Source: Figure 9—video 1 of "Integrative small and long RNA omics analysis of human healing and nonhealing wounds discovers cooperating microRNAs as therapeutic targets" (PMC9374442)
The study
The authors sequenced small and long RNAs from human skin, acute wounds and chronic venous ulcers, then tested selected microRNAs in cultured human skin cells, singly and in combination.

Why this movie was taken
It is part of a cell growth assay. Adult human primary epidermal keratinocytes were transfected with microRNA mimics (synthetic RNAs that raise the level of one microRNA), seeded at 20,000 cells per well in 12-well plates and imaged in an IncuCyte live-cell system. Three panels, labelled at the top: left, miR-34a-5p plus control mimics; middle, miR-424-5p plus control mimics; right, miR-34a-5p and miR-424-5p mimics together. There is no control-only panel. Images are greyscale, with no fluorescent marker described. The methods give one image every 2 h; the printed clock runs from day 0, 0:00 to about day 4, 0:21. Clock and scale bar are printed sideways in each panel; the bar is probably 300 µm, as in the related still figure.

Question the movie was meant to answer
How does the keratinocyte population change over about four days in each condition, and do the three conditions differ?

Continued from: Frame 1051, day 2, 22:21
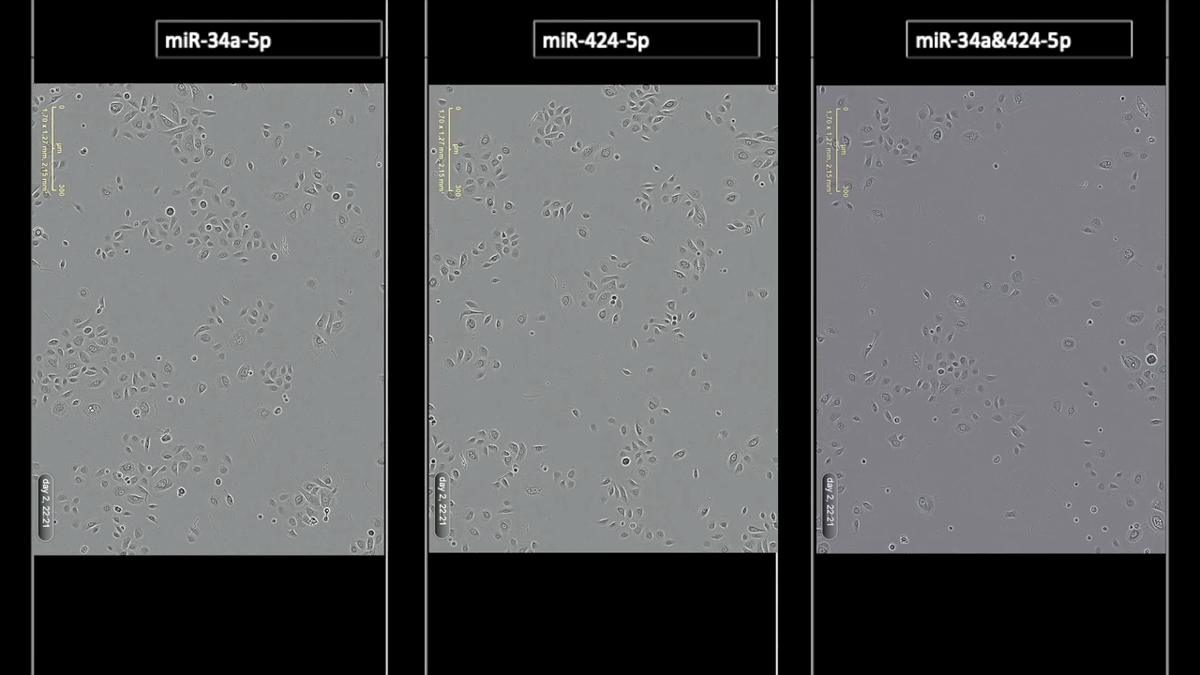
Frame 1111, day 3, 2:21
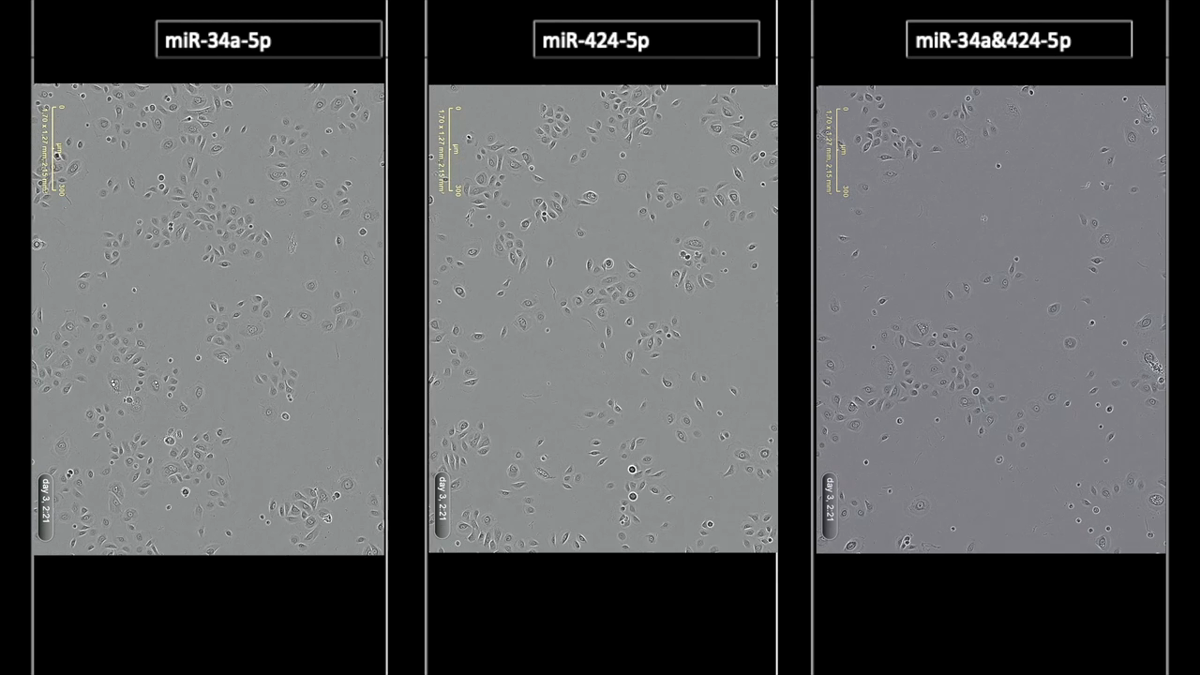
The keratinocytes keep cycling in all three conditions, but none of the populations expands much over these four hours. With miR-34a, the two large round cells in the upper colony are gone from their spots by 0:21 and compact bright cells appear nearby, supporting mitosis though not proving lineage. Two round cells in the lower colony stay put throughout, so they are probably arrested, damaged or poorly attached. The left-hand colony loosens further as its cells crawl apart.

With miR-424, compact bright doublets in and beside the central colony give way to flattened or elongated cells by 0:21, and new ones appear in upper groups at 2:21, fitting continued division. One lower round cell persists for four hours, too long for ordinary mitosis.

With the combination, a short column of compact cells in the central group at 0:21 is gone by 2:21, suggesting some division. A similar large round cell sits about 60 µm farther out at 0:21, cut by the field edge, so the edge cell probably drifted outward, which fits weak attachment better than mitosis. At 2:21 a granular, fragmented body lies there against a broad cell, possibly remains of a dead cell. Much of the substrate remains bare, and growth relative to the start now looks slowest here.

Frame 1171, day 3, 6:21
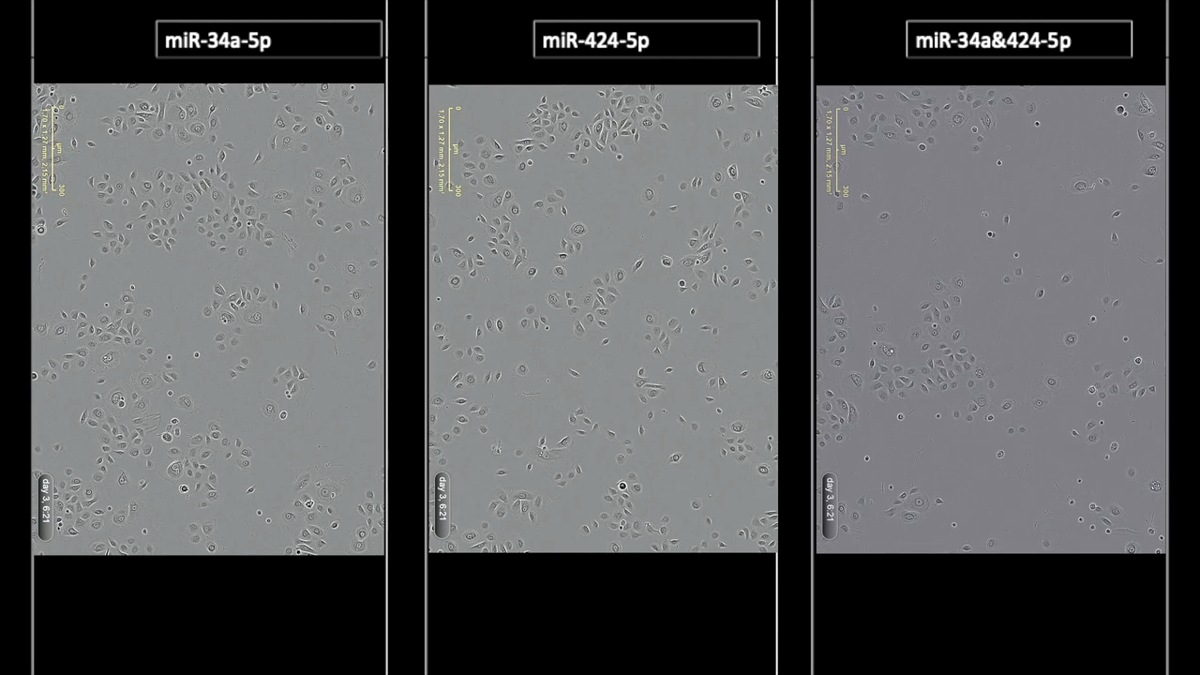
The keratinocytes still divide and crawl, most visibly here with miR-424, but four hours bring little clear net growth. With miR-424, the compact bright cells in the right-hand group at 2:21 give way to flattened and elongated cells by 4:21. New doublets beside the central colony and in the lower field at 4:21 are gone from those spots by 6:21. This repeated turnover fits daughters respreading after mitosis, so the mimic probably slows the cycle at most rather than stopping it. The upper groups become fuller as the lower-left one disperses, so crawling still shapes local density. One lower cell stays round throughout, probably arrested or damaged.

With miR-34a, part of the upper colony draws into a tight group by 6:21 while the lower-right cluster thins.

With the combination, a few compact bright cells appear in the central group at 4:21, suggesting occasional division or rounding, but the group barely grows. A large round cell appears near the upper edge by 4:21 and remains, more consistent with weak adhesion than normal mitosis.

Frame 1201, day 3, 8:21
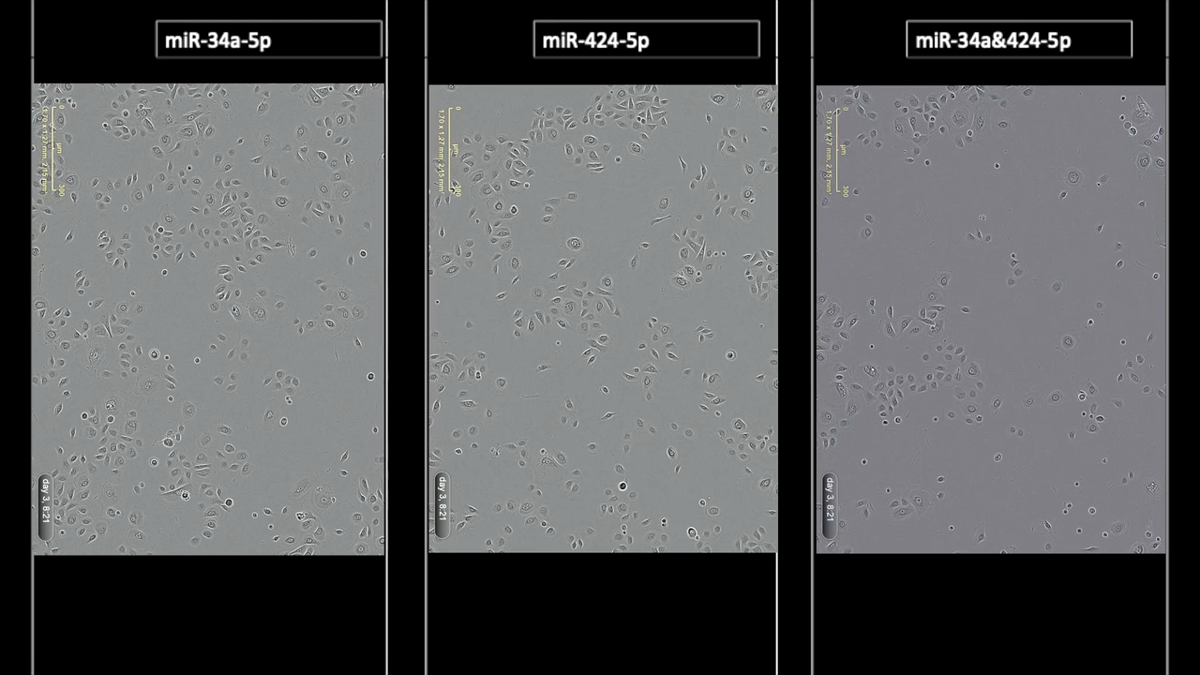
The keratinocytes mainly crawl and regroup over these two hours, so density shifts locally without a clear rise in number in any condition. With miR-424, the narrow central chain becomes a broader, fuller group as the group on its left disperses and cells gather nearer the upper edge. The change is too fast for division to be the main cause, so recruitment across bare substrate probably dominates. The lower round cell stays in place, still fitting arrest or damage.

With miR-34a, the tight group in the upper colony loosens again and the left-hand colony thins. Several bright round cells dot the lower half, and one frame cannot separate mitosis from poor adhesion.

With the combination, the upper part of the central group draws into elongated cells partly separated from those below. The large round cell near the upper edge is gone, so it may have detached or finished a slow mitosis, making my weak-adhesion reading less secure. Wide bare areas persist, still consistent with the strongest restraint.

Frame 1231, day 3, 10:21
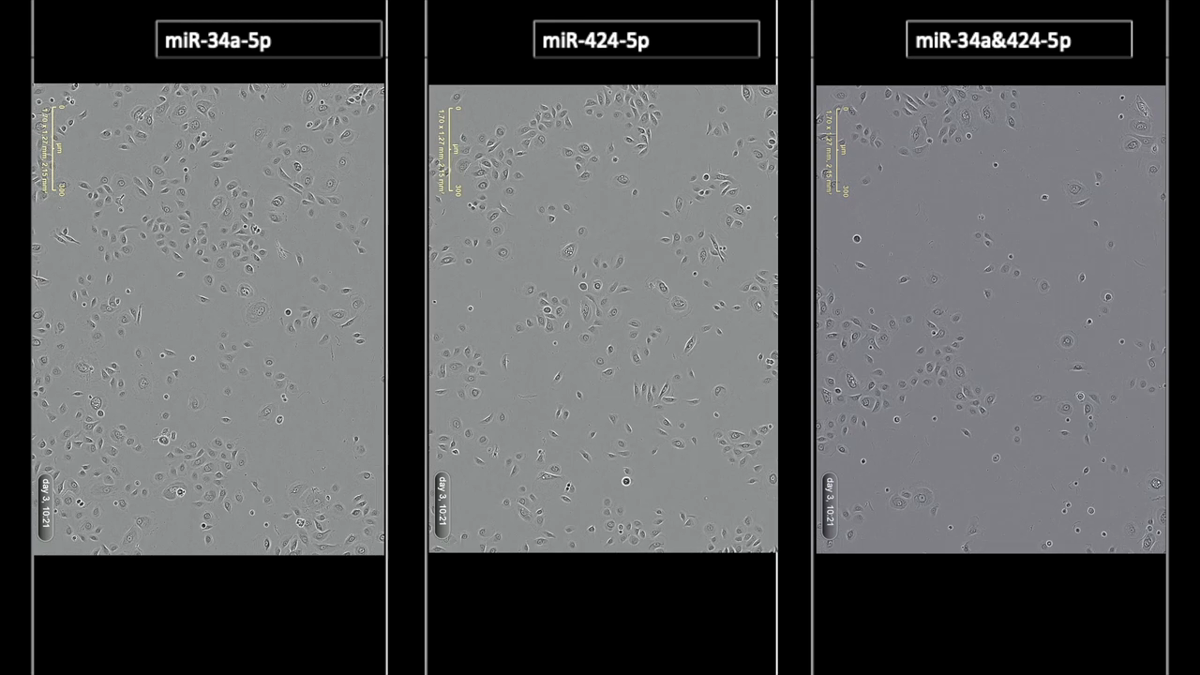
The keratinocytes keep redistributing, and several cells with miR-424 appear to be preparing to divide, but two hours bring no clear net growth in any condition. With miR-424, three cells in or beside the central colony are newly round and bright at 10:21. Finding them among well-spread neighbours makes mitotic entry more likely than poor adhesion, though their outcome is not yet visible. Below and to one side, several elongated cells line up side by side where only a loose group lay before, probably by crawling and contact alignment. The persistent lower round cell stays in place, while another near the lower edge disappears, either by respreading or by leaving the field.

With miR-34a, the lower-left colony loosens as cells populate the lower middle and a group of broad cells gathers at the lower right.

With the combination, the central group separates into an edge cluster and smaller groups. A bright round cell newly appears on bare substrate above it, dividing or weakly attached. Wide gaps remain unfilled, as expected if cell gain is weak.

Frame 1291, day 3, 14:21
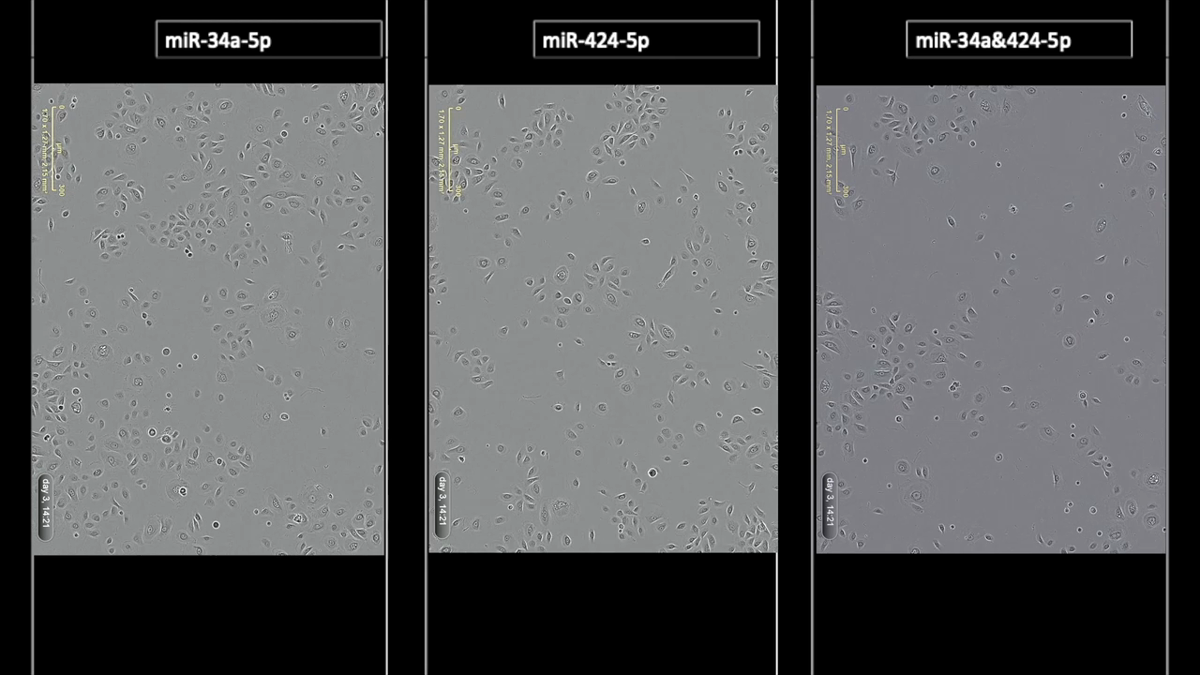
The keratinocytes with miR-424 probably complete some of the divisions that seemed to be starting. The three round cells in or beside the central colony are gone from those spots by 12:21, when small, narrow cells pack its left side, and by 14:21 the colony has flattened and spread. This fits mitosis followed by daughters respreading, though individual lineages cannot be traced. The side-by-side row below breaks up by 12:21, so that alignment was transient. The persistent lower round cell creeps slightly, so it is better described as weakly attached than fixed.

With miR-34a, the upper colony draws into tighter groups with a few compact bright cells, while the lower-left field fills, probably by crawling plus some division. Several round cells there remain ambiguous.

With the combination, the central group rejoins by 12:21 and then tightens around elongated cells. The round cell on bare substrate is gone by 12:21, its fate unclear. The wide bare areas remain, so regrouping still outweighs any visible gain.

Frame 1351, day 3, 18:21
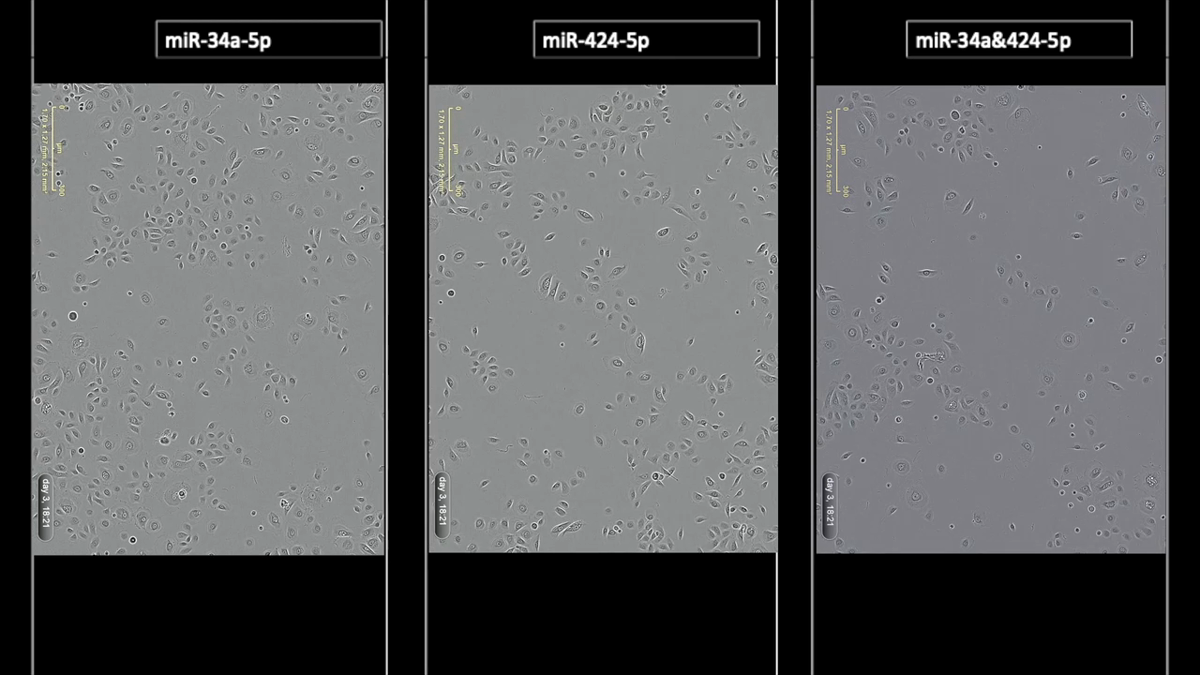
The miR-34a keratinocytes keep adding cells while their upper colony opens out. Two neighbouring groups fill with narrow cells and several compact bright ones by 16:21, then merge by 18:21 into a broader, looser colony with fewer bright cells in it. Some daughters have probably respread after mitosis, but the merger itself reflects crawling. A broad, granular cell stays large and flat nearby, while a small round pair farther down persists throughout, too long for normal mitosis. The population thus still mixes cycling cells with probably arrested or damaged ones.

With miR-424, the central colony holds together at 16:21, then separates into a loose group and a short row of elongated cells lying side by side. The lower round cell persists, still weakly attached.

With the combination, the central group loosens by 16:21, and cells gather toward the lower far side by 18:21. A large round cell appears in the upper group, its fate unclear. The upper middle remains sparse, yet the field holds about a tenth more cells than at 14:21, the largest proportional gain of the three, so division probably continues despite both mimics.

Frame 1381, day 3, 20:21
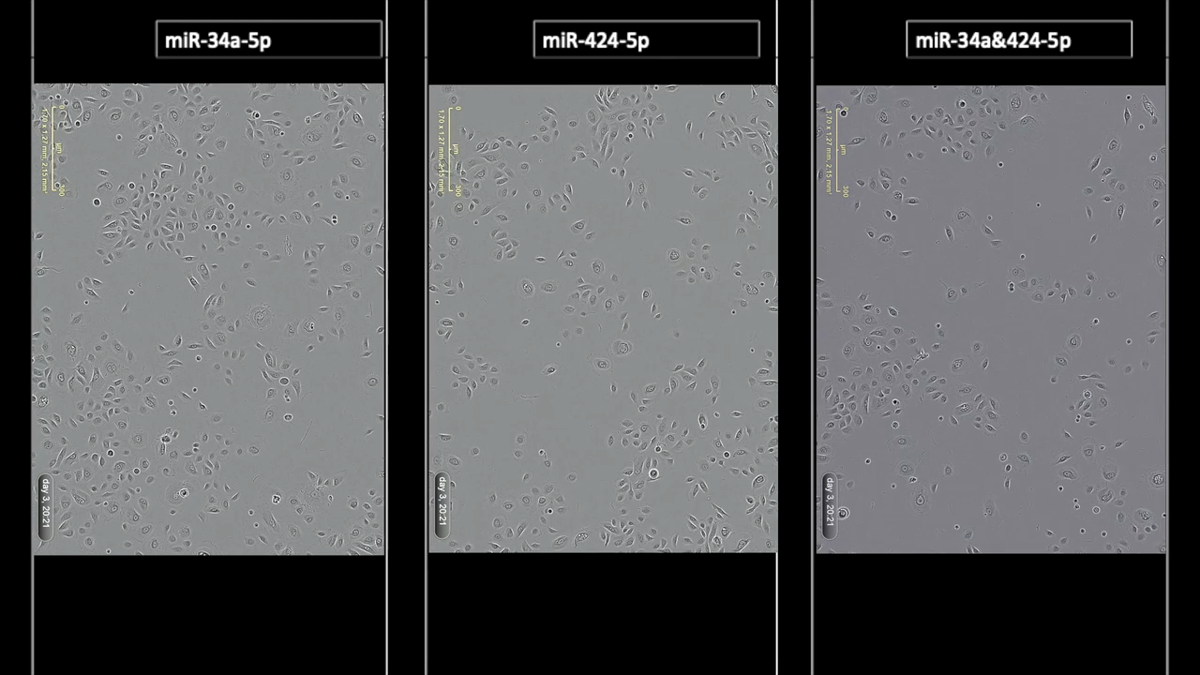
The keratinocytes mainly regroup over these two hours, with probable divisions in places and only small gains in number. With miR-34a, the upper colony draws together again after its merger, packing narrow cells with a few compact bright ones. The round pair farther down stays in place, still fitting arrest or damage, while the large round cell near the left edge disappears, its fate unclear.

With miR-424, the short row of elongated cells breaks up, so that alignment was also transient. A bright doublet near the lower edge is gone, consistent with daughters respreading. Cells gather in the lower right around a large round cell that was already round at the same spot at 18:21, probably the weakly attached one noted before rather than a cell in mitosis.

With the combination, a large round cell is still present in the upper group about 50 µm from the earlier one, so it is probably the same cell, poorly attached or slow in mitosis. The lower far-side cluster loosens as cells collect above it. A compact bright pair appears in the middle of the field, possibly sister cells. Wide bare areas persist, though the field continues to gain cells slowly.

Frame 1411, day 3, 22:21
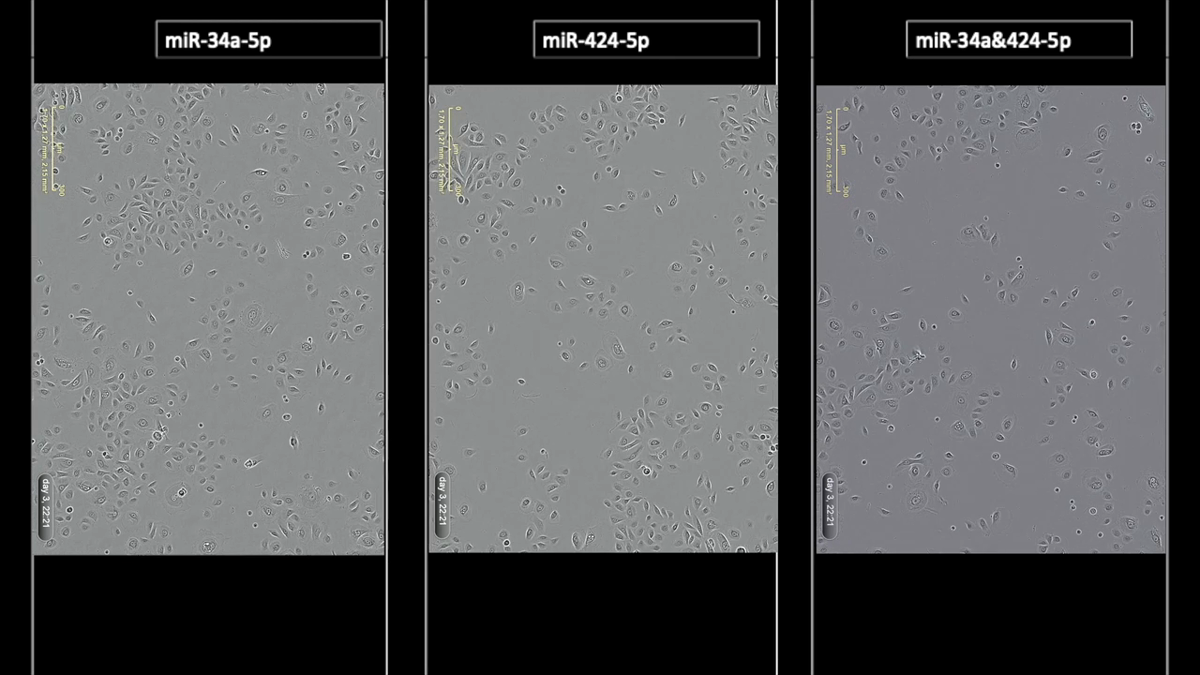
The miR-34a keratinocytes probably complete some divisions while continuing to crawl. In their upper colony, most of the compact bright cells are gone from their spots and narrow, flattened cells pack the area, as expected if daughters have respread. The large round cell just above the persistent round pair is also gone, with a broad cell and a loose row of small cells now nearby; division or respreading could explain it. The pair itself stays put, and the broad, granular cell remains large and flat, so the population stays mixed.

With miR-424, elongated cells pack together near the upper left edge while the central colony thins, too quickly for division to be the main cause. The lower right fills further. Its large round cell, in place since at least 18:21, is smaller and less regular, which argues further against ordinary mitosis and may mean damage.

With the combination, the row beside the compact bright pair disperses, so the pair's outcome cannot be followed. Several bright round cells newly cluster near the upper far edge, dividing or weakly attached, and the round cell in the upper group is no longer distinct. The field remains sparse, with no clear net gain.

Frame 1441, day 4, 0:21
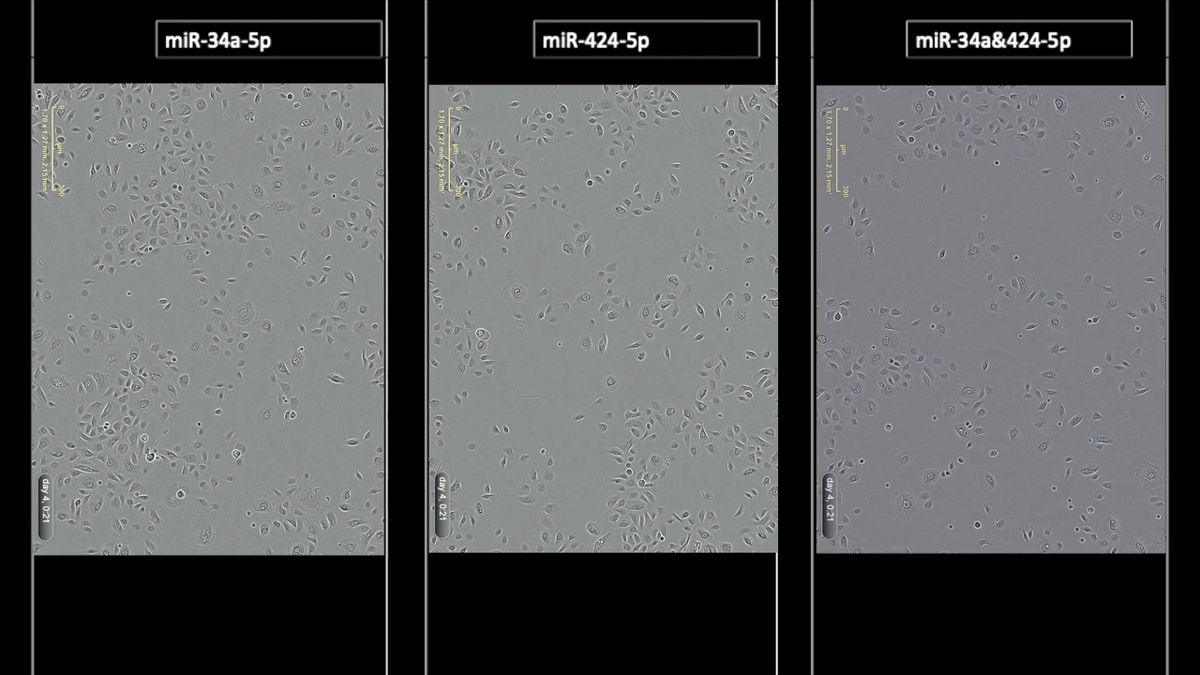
The keratinocytes mainly respread and regroup over the last two hours. With miR-34a, the upper colony loosens as compact bright cells accumulate in the lower-left group, probably mixing mitotic with damaged cells. The broad, granular cell stays large and flat, probably out of the cycle.

With miR-424, the packed elongated cells at the upper left edge widen and separate, so that tight packing lasted only hours. The lower-right large round cell is no longer distinct; after at least four hours rounded in place, loss or late respreading is likelier than division. A new large round cell appears in the left-edge group.

With the combination, the upper far-edge cluster disappears, its fate unclear, and the left-hand group opens out. Broad, flat cells are common among the small ones.

After four days no population is confluent. The miR-34a field holds about 370 cells, miR-424 about 315 and the combination about 215. Measured against their own starts, miR-34a and miR-424 have each grown about fourfold, equivalent to a doubling time near 41 h, and the combination a little over threefold, near 51 h. The two single mimics therefore differ in density mostly because they started differently, while the combination grows modestly slower. That fits stronger restraint by the pair without arrest, but uneven starts, possible cell loss, one field each and no control leave it unproven.

